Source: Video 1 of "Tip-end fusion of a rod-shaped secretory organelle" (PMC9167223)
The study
Weibel–Palade bodies (WPB) are rod-shaped secretory organelles of endothelial cells that store von-Willebrand factor (VWF). The authors use live imaging of primary human umbilical vein endothelial cells (HUVEC) to ask how these rods are oriented when they fuse with the plasma membrane, and which proteins and lipids are involved.

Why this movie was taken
It is part of the basic description of WPB fusion. HUVEC express VWF-EGFP, which marks WPB, and are stimulated with 20 µM histamine during acquisition. The single marker is imaged in two ways: TIRF (red), which shows only signal at or very near the plasma membrane, and epifluorescence (green), which also shows signal deeper in the cell. Overlap looks yellow to orange. It is one small cropped view with no printed clock or scale bar. The text gives acquisition at about 4 frames per second (methods: 2–5); the supplement lists 50 frames per second for the video, probably playback. The moment of histamine addition is not marked.

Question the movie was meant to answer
How are individual WPB positioned relative to the plasma membrane, and how do the shape and brightness of their VWF signal change over time with histamine stimulation?

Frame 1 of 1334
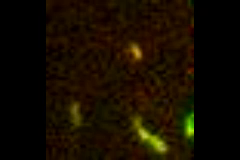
This endothelial cell keeps VWF ready for release in Weibel–Palade bodies, where VWF multimers coil into parallel tubules that stiffen the organelle into a rod. From other work, histamine acts through Gq-coupled H1 receptors to raise cytosolic calcium. Rab27a, Munc13-4, annexin A2–S100A10 and SNAREs then help tether WPB and fuse them with the plasma membrane. The stored lumen is acidic, which partly quenches EGFP, so an opening fusion pore should make VWF-EGFP brighten as the pH rises. The VWF then unfurls and the rod rounds up before its contents disperse. The experiment asks which part of the rod meets the membrane first, by comparing TIRF with epifluorescence.

At this moment the WPB look stored and intact. Three elongated bodies are compact, with no burst or spreading cloud of VWF. The short upper one has a relatively strong TIRF share, so it probably lies close to the membrane. The long lower one, perhaps two WPB end to end, is weighted toward epifluorescence, especially at its brighter end, hinting that this end sits deeper. The faint rod is visible in both modes, while a body cut off by the crop edge is mostly epifluorescent, so probably deeper still. Channel scaling makes these depths relative.

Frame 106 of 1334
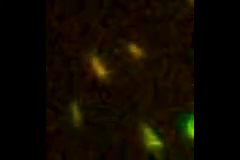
A single WPB is being carried through the cell while its neighbours stay put. The long lower body was indeed two WPB end to end. The upper one pulls away and travels lengthwise on a course that brings it beside the short upper WPB, covering about two of its own lengths in some 17 seconds at the stated rate before slowing almost to a stop. Sustained travel in one direction, while nearby rods barely shift, argues against diffusion or cell drift. It suggests motor-driven transport, probably along a microtubule: in other work long WPB runs stop when microtubules are removed, and the Rab27a effector MyRIP brakes WPB mainly by binding cortical actin itself rather than through myosin Va (PMC4760305).

The traveller ends with a stronger TIRF share, as if it has settled nearer the membrane, but this share fluctuated along the way, so docking is only a guess. It stays rod-shaped, without a lasting brightening or VWF cloud, so nothing indicates fusion. The other rods probably remain tethered or trapped, although the former partner swings on the spot to a steeper angle. Whether histamine has arrived cannot be told.

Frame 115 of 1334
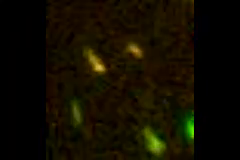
The WPB still hold their VWF: through a brief whole-field disturbance, every rod survives with its elongated shape. All the organelles blur together and then regain their outlines. At first the traveller, its former partner and the faint rod lose TIRF signal and show mainly in epifluorescence; then the TIRF share rises across the cell, background included, before falling back. Simultaneous loss and recovery points to a focus or illumination jolt, not to WPB swelling or moving to the membrane. The short upper WPB keeps its TIRF signal at the worst moment, which fits a position closest to the membrane. Adding histamine could have caused the jolt, but that is a guess, and no organelle response confirms it.

The traveller edges a little further along its own axis, while its short neighbour and the faint rod stay in place and its former end-to-end partner shifts slightly the opposite way. These differing shifts are hard to explain by cell drift alone, so the traveller is probably still on its track or loosely tethered. No WPB rounds up, brightens lastingly or sheds a VWF cloud, so fusion has not visibly begun.

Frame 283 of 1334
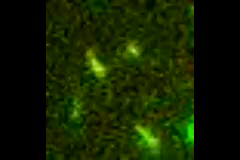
The WPB have settled into a mostly held, still-loaded state. The traveller edges back by about a quarter of its own length early on and then hovers beside its short neighbour, so its run has ended. It has probably left its track for a cortical hold, perhaps actin bound through Rab27a and MyRIP, although trapping in dense actin would look the same. Its former partner, deeper in the cell, still has some freedom: it gradually swings to a shallower angle, and its thinner end reaches back toward the middle of the field. A rigid rod pivoting on a loose attachment would do this, as would slow pulling along a filament.

The epifluorescence share rises in every rod, and also in the background, with a grainier field at the end. Because the background shares the change, it cannot be read as pH-driven EGFP brightening or as WPB retreating from the membrane; focus, TIRF intensity or display scaling could explain it. No rod rounds up and persists as a sphere, and none releases a VWF cloud, so a histamine response is still not visible.

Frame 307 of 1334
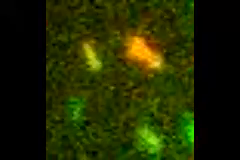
The short upper WPB has very probably just fused with the plasma membrane, the first exocytosis-like event in this view. It stays compact and dim until its epifluorescence roughly doubles while it is still compact and its TIRF signal is unchanged. Within three more frames, under a second at the stated rate, TIRF rises more than fivefold and the body becomes several times larger. Its neighbours do not brighten with it, so a focus or illumination jolt cannot explain the jump. An opening fusion pore would let protons escape and unquench EGFP, while VWF unfolding at the membrane would add area and TIRF signal. The epifluorescence lead fits neutralisation before spreading, but a lag between the two exposures could also produce it.

The VWF patch is elongated, extending from the old rod well past its end away from the traveller, so no clean rounding is visible; this shape alone does not show which part of the WPB fused. The traveller remains a loaded rod, but it has begun to move again, sliding along its axis by about a quarter of its length. Histamine-evoked calcium is the likely trigger of the fusion, although one event could be spontaneous.

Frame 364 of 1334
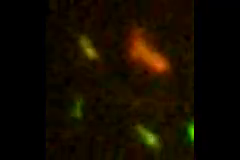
The fused WPB's VWF does not wash away at once; it stays as a patch at the cell surface, as expected if the multimers leave as a slowly unfurling mass. For about 14 seconds at the stated acquisition rate the patch remains large, elongated and weighted to TIRF. In other work VWF-EGFP disperses from fusion sites with a half-time of several minutes, against a few seconds for its soluble propeptide (PMC3214045). Epifluorescence in the patch falls early, but the background drops abruptly at the same moment, so part of its shift toward TIRF is optical.

The patch takes on a bent form: a broad, fuzzy part over the old rod and a narrower arm that stays compact at its tip. The arm may be VWF still packed in tubules while the broad part has unfolded, or VWF being drawn out along the membrane; neither shows where the pore opened.

A brief TIRF rise affects every rod and the background, so it is not a second burst. The traveller stays loaded but keeps sliding along its own axis, by nearly a third of its length, while the faint rod hardly moves. This renewed directed motion suggests it was not firmly tethered. Histamine has therefore not triggered synchronous release here, if it is acting.

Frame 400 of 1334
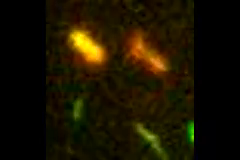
The traveller has now very probably fused too, making this the second exocytosis-like event. It finishes its renewed slide and halts for only about 5 seconds at the stated rate, still a thin, dim rod. Its VWF-EGFP then becomes intense in both TIRF and epifluorescence within three frames, under a second, while the other WPB show no such jump. Just before this its TIRF share was nearly even from end to end, so the rod lay roughly flat along the membrane. The whole rod brightens together and becomes about twice as wide but remains elongated, as expected if protons escape quickly along the lumen before the VWF tubules have unravelled. TIRF reaches a little beyond epifluorescence around the end nearest the first patch, perhaps because VWF is spilling there; this hints at the pore's position without proving it.

The rod fused soon after moving rather than after a long stay in place, so brief capture was enough. A second fusion makes a histamine response likelier, though WPB clearly respond one at a time. The first patch narrows slightly, so its VWF may be slowly dispersing.

A dim extra body appears end to end behind the former partner and makes it look longer. It is probably another loaded WPB, a newcomer arriving from beyond the crop.

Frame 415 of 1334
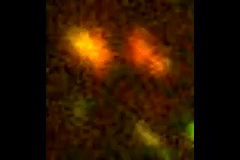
The freshly fused traveller is keeping its rod shape while its VWF comes to lie more at the membrane. Over 13 frames, about 3 seconds at the stated rate, it stays bright and elongated rather than flashing and vanishing, which strengthens the case for fusion. Its signal shifts gradually from balanced to TIRF-weighted, most clearly at the end nearest the first patch, and that end creeps slightly outward. The unfused rods do not share this shift, so VWF is probably emerging or settling at that end while the far end remains more tightly packed. VWF tubules seem to hold together for seconds after the pH jump, since no sphere forms.

The first patch resolves into two lobes joined by a thin waist, perhaps two masses of VWF still linked by strands.

In the last frame everything blurs and the background's TIRF share rises, as in the earlier jolt, so the apparent swelling of both patches and the near loss of the faint rod are not release.

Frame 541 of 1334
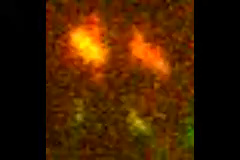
The fused traveller holds most of its VWF as a rod-shaped core for about 30 seconds at the stated rate, with a diffuse TIRF-weighted fringe mainly on the flank facing the first patch. This flank carries roughly twice the signal of the opposite one within a few seconds of the interval's start, so some VWF has probably loosened and spread along the membrane on that side. The fringe's further growth late on is not reliable, because the background's TIRF signal more than doubles at the same time. Once focus recovers, both modes again share the rod's core, so the earlier end-weighted TIRF shift was partly the jolt and is weaker evidence for where the pore lies.

The first patch keeps its bent, TIRF-weighted form and flickers between two lobes and a continuous streak, which would fit one linked but uneven mass of VWF.

The former partner stays unfused and, in the later part, moves toward the fused pair by more than half its length in about 12 seconds, while the faint rod hardly shifts. This suggests cytoskeletal pulling rather than cell drift. As it goes it separates from the dim newcomer, which stays behind near the crop edge as a distinct body. The faint rod reappeared after the blur, confirming that it had not released, and no third fusion occurs.

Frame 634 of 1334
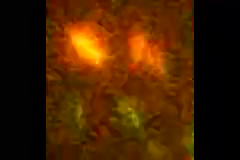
The two fused WPB are now in a slow release phase: their VWF stays at the cell surface about 23 seconds longer (at the stated rate) instead of diffusing away like a small soluble cargo. The traveller keeps a bright, elongated core shared by both modes inside a broad TIRF-weighted halo. Probably part of its VWF is still packed as tubules while the rest has loosened against the membrane. The background is bright and noisy throughout and the loaded rods look smeared, so much of the halo's breadth is optical.

The first patch remains a bent, TIRF-weighted streak. Its outline varies between frames and looks split in the last one, but this contrast loss is too strong to show VWF pulling apart.

The former partner keeps creeping lengthwise toward the fused pair while the faint rod stays put, which supports cytoskeletal pulling along a track. The dim newcomer lingers behind it, partly outside the crop. Neither brightens abruptly, so no third fusion is visible.

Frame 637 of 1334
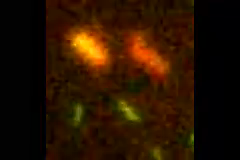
Neither fused WPB releases anything new in this interval, which lasts under a second at the stated rate; the view simply recovers from a loss of contrast that had built up over the previous half minute. Both backgrounds fall by about half and every rod sharpens at once. The first patch appears as one continuous, bent TIRF-weighted streak, so its VWF had not pulled apart. The traveller's halo contracts as the background falls, so much of that breadth was optical. A modest fringe remains, TIRF-weighted mainly at the end and flank facing the first patch, so some VWF has probably loosened there.

The sharper view shows the two fused WPB at different stages. The earlier one is strongly TIRF-weighted, as if its remaining VWF lies flat against the membrane, whereas the traveller keeps a rod-shaped core bright in both modes, probably still-packed tubules. The faint rod, the former partner and the newcomer at the crop edge reappear slender and dim, confirming that they remain loaded.

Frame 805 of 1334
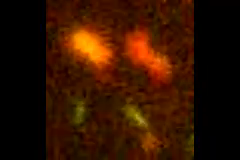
The newcomer WPB is being brought back into this part of the cell. After lingering at the crop edge it moves lengthwise toward the former partner, most of the way within about 7 seconds at the stated rate, then stops nearly end to end with it. Directed approach followed by arrest again suggests motor transport and cortical capture. Its TIRF share rises during the approach while the background has hardly changed, so it has probably come nearer the membrane. Its later, more diffuse and TIRF-weighted look coincides with a rising background, and without an abrupt brightening fusion cannot be claimed. The former partner slips back in steps from the fused pair, by about a third of its length over the interval, so its pull was not persistently one-way.

Both fused WPB still retain VWF at the surface. The first patch repeatedly shows two lobes joined by a waist, so its VWF is probably unevenly dense but linked. The traveller remains elongated, but its core loses some epifluorescence share, perhaps as packed VWF loosens, though the background shift makes that uncertain.

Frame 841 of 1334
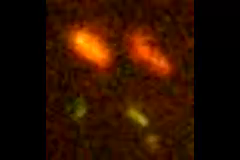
The system is in a holding phase, with two fused WPB still retaining VWF and the others still loaded; no third fusion occurs over these roughly 9 seconds at the stated rate. The traveller keeps a bright, elongated core seen in both modes inside a TIRF-weighted fringe, so much of its VWF probably remains packed long after the pH jump. Its core does not keep losing epifluorescence share, which weakens my suggestion that it was visibly loosening.

The first patch stays TIRF-weighted and alternates between two lobes and a continuous tapering streak. Flicker that reverses within seconds cannot show VWF separating or rejoining, although a linked mass with uneven density would fit.

The newcomer remains nearly end to end with the former partner, consistent with capture. It looks slender again and its TIRF share falls back, partly with the background, so its approach to the membrane was shallow or reversible and it is still loaded.

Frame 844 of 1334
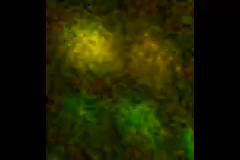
No biological step can be read from this interval of under a second at the stated rate. All the WPB, fused and unfused, lose their outlines together while the background shifts toward epifluorescence, so this is another focus or illumination jolt. The fused WPB have not suddenly lost their VWF, and the apparent swelling of the former partner is not rounding or fusion.

As at the start of the first jolt, loaded rods lose their TIRF signal. Both fused patches still show VWF in both modes, whereas the former partner becomes purely epifluorescent while keeping its epifluorescence signal, and the faint rod follows. That would fit released VWF lying at the membrane and loaded WPB lying slightly deeper, although the fused patches are also much brighter and could simply stay detectable for longer. The epifluorescent body at the crop edge beyond the newcomer is probably the deeper WPB seen cut off there from the beginning, which has drifted almost out of view and spreads back in as it blurs; it has not arrived by transport.

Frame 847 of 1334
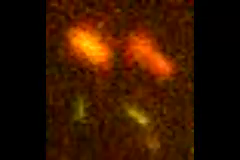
The WPB are in the same holding phase as before the jolt, and no release step occurs in this interval of under a second at the stated rate. Focus or illumination recovers, and both fused WPB return in place with their VWF still at the surface. The traveller again has an elongated core shared by both modes inside a TIRF-weighted fringe, while the first patch is a TIRF-weighted streak, broad at one end and compact at the other. Their reappearance is not a new brightening, because the unfused rods sharpen at the same time.

The former partner and faint rod are slender and dim again, confirming that they remain loaded. The former partner again shows in both modes, so its epifluorescence-only look during the jolt is weak evidence that it lies deeper. The newcomer persists as a faint body beyond the former partner. The epifluorescent body at the crop edge shrinks back out of view, as expected of a WPB lying mostly outside the crop, so it neither arrived nor left.

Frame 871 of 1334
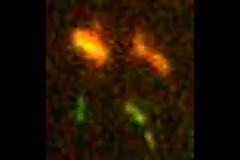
The system is still holding. Over about 6 seconds at the stated rate, both fused WPB keep their VWF at the surface and no third WPB fuses. As focus finishes recovering, the first patch narrows from a broad streak to two TIRF-weighted lobes joined by a thinner, bent waist, a form that persists with only minor flicker. The initial narrowing is optical, but the lasting form suggests unevenly dense VWF, probably two masses still linked by strands. The alternation I described earlier was therefore probably at least partly a focus effect. The traveller keeps its elongated core, bright in both modes, so much of its VWF probably remains packed.

The newcomer is again a slender, dim rod lying nearly end to end with the former partner at a slightly steeper angle. It is clearly a separate, intact WPB, and its staying there supports tethering or trapping. By the end, the faint rod looks more epifluorescent, but the background shifts the same way, so retreat from the membrane cannot be inferred.

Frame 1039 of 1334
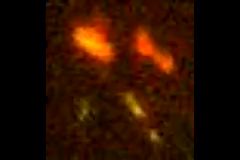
The two fused WPB go on retaining VWF at the surface for about 42 seconds more at the stated rate, with no third fusion. The first patch keeps two lobes joined by a waist and ends straighter and more TIRF-weighted, as if linked VWF is settling flat and being drawn out along the membrane. The background's TIRF share also climbs, so the straightening is better evidence than the channel shift. The traveller still has a rod-shaped core within its fringe, so unpacking remains incomplete.

The former partner advances modestly toward the fused pair, further than the slight shift shared by the other WPB, so slow cytoskeletal pulling has probably resumed. Its leading end gains TIRF share before the faint rod does, hinting that it is approaching the membrane, but it stays slender and dim, hence loaded. The newcomer varies in apparent length and angle, consistent with a rod tilting on a loose tether, though its faint signal makes this uncertain.

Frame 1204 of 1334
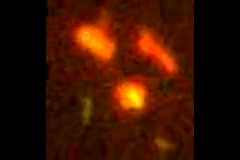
The former partner has very probably fused, making this the third exocytosis-like event. It keeps a dim, slender, loaded shape almost to the end, but creeps a further fifth of its length toward the fused pair. Its TIRF share climbs gradually throughout while the faint rod's barely changes, so it probably drew closer to the membrane first; the share stays similar along its length, as for a rod lying nearly flat. Its epifluorescence then jumps by about three quarters with TIRF unchanged and the rod still elongated. Within three more frames, under a second at the stated rate, TIRF rises more than threefold and the rod gives way to a nearly round patch. The first event showed the same order, which favours pH neutralisation before VWF spreads, though a lag between exposures is not excluded.

This is the clearest rounding so far, as expected if VWF tubules unravel after the pH jump and no longer hold the organelle stiff. A small core along the rear half of the old rod stays bright in both modes, while TIRF-weighted signal surrounds the end facing the fused pair. VWF has probably loosened there first, which hints at the pore's position without proving it.

The two earlier patches still retain VWF, so release remains staggered. The newcomer, still loaded, creeps away and swings to a shallower angle, so its capture was looser than I suggested.

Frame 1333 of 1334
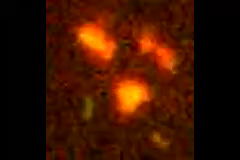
The third fused WPB is completing the shape change that the traveller never made: its VWF has collapsed from a rod into a compact, rounded mass. The bright core along the old rear half is gone within about 3 seconds at the stated rate. That rear corner empties as the strongest signal shifts toward the patch's centre, as if the last packed tubules unravelled and the remaining organelle was drawn in. A rounded epifluorescent core, narrower than the TIRF patch around it, persists to the end. Over the next half minute the patch only flickers between round and blunt triangular forms, and its total signal in either mode hardly changes, so its VWF stays at the surface. In other work WPB that stay open through a pore swell into such spheres with VWF immobile inside (PMC4169479); this patch could be that or VWF held outside. The fringe now surrounds most of the mass, so its earlier one-sidedness is weaker evidence for the pore's position.

The first patch again shows two lobes, now with a faint waist, while the traveller keeps its elongated core. The newcomer swings back to a steeper angle and edges toward the third patch, so its creeping away was reversible. It and the faint rod remain loaded, leaving release staggered and incomplete as the movie ends.

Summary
Endothelial cells hold coiled VWF in acidic, rod-shaped WPB. In other work, histamine raises calcium, which drives fusion; as pH rises, VWF-EGFP brightens and the tubules unravel. Here, times assume 4 frames per second. During the first 26 s one WPB travelled about two of its own lengths, probably along a microtubule, then paused near a short neighbour. That neighbour very probably fused by about 77 s (frame 307), leaving an elongated, TIRF-weighted VWF patch. Around then the traveller slid on by a further two-thirds of its length, stopped for about 5 s and fused by about 100 s (frame 400), brightening along its length while staying elongated. Its former partner crept toward the fused pair, gained TIRF signal, fused by about 301 s (frame 1204) and rounded up. All three kept VWF at the surface until the end, about 333 s, while the faint rod and a newcomer that came in at the crop edge stayed loaded. Release was therefore staggered and incomplete. Histamine probably drove it, but the moment of addition is unmarked and there is no unstimulated control.

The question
Largely for positioning and time course, not for the pore. Shortly before fusing, each of the three WPB had a nearly even TIRF share along its length, as for rods lying roughly flat on the membrane. In the paper's companion video of tip fusion the share falls steeply from one end to almost nothing at the other, so a tilted rod would have been recognisable. This agrees with the movie's own caption, which calls it lateral fusion, and fits the traveller best because its whole length brightened together (frame 400). Flat contact does not fix the pore: the first patch extends past one end of the old rod, and in the third the rear was drawn in. Absolute TIRF share is only relative, because focus and background shift, and TIRF is clipped in the bright patches. The time course is clear: each brightening takes at most about 1.5 s. In the first and third, epifluorescence rose while the body was still compact, and TIRF and area followed within a second (frames 304–307, 1201–1204). Shape outcomes differ: a bent or two-lobed patch, a rod with a fringe, and a rounded mass (frame 1333).

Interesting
1. Unpacking differs between fused WPB: the traveller keeps a rod-shaped core for almost four minutes, whereas the third loses its rod shape within about a second, nearer the fraction of a second reported elsewhere (PMC4169479). A narrow pore or slower tubule unravelling could explain this. I am confident of the difference, not the cause. Soluble dyes of graded size would test pore width.

2. Two of the three WPB moved before fusing: the traveller until about 5 s before, and the third over minutes while its TIRF signal doubled at constant epifluorescence. This could mean transport to a release-competent site, but three events cannot exclude chance. Mapping many fusion sites, with Rab27a or SNARE markers and microtubule or actin disruption, would test it.

3. Released VWF leaves very slowly: the first two patches lose only about a fifth of their epifluorescence in some 220 s, while the loaded faint rod does not dim. In other work VWF-EGFP at 37 °C disperses with a half-time near 340 s (PMC3214045). I am fairly sure of the persistence, less of whether the VWF is outside or held in an open organelle. Antibody against external VWF, added live with and without flow, would tell.

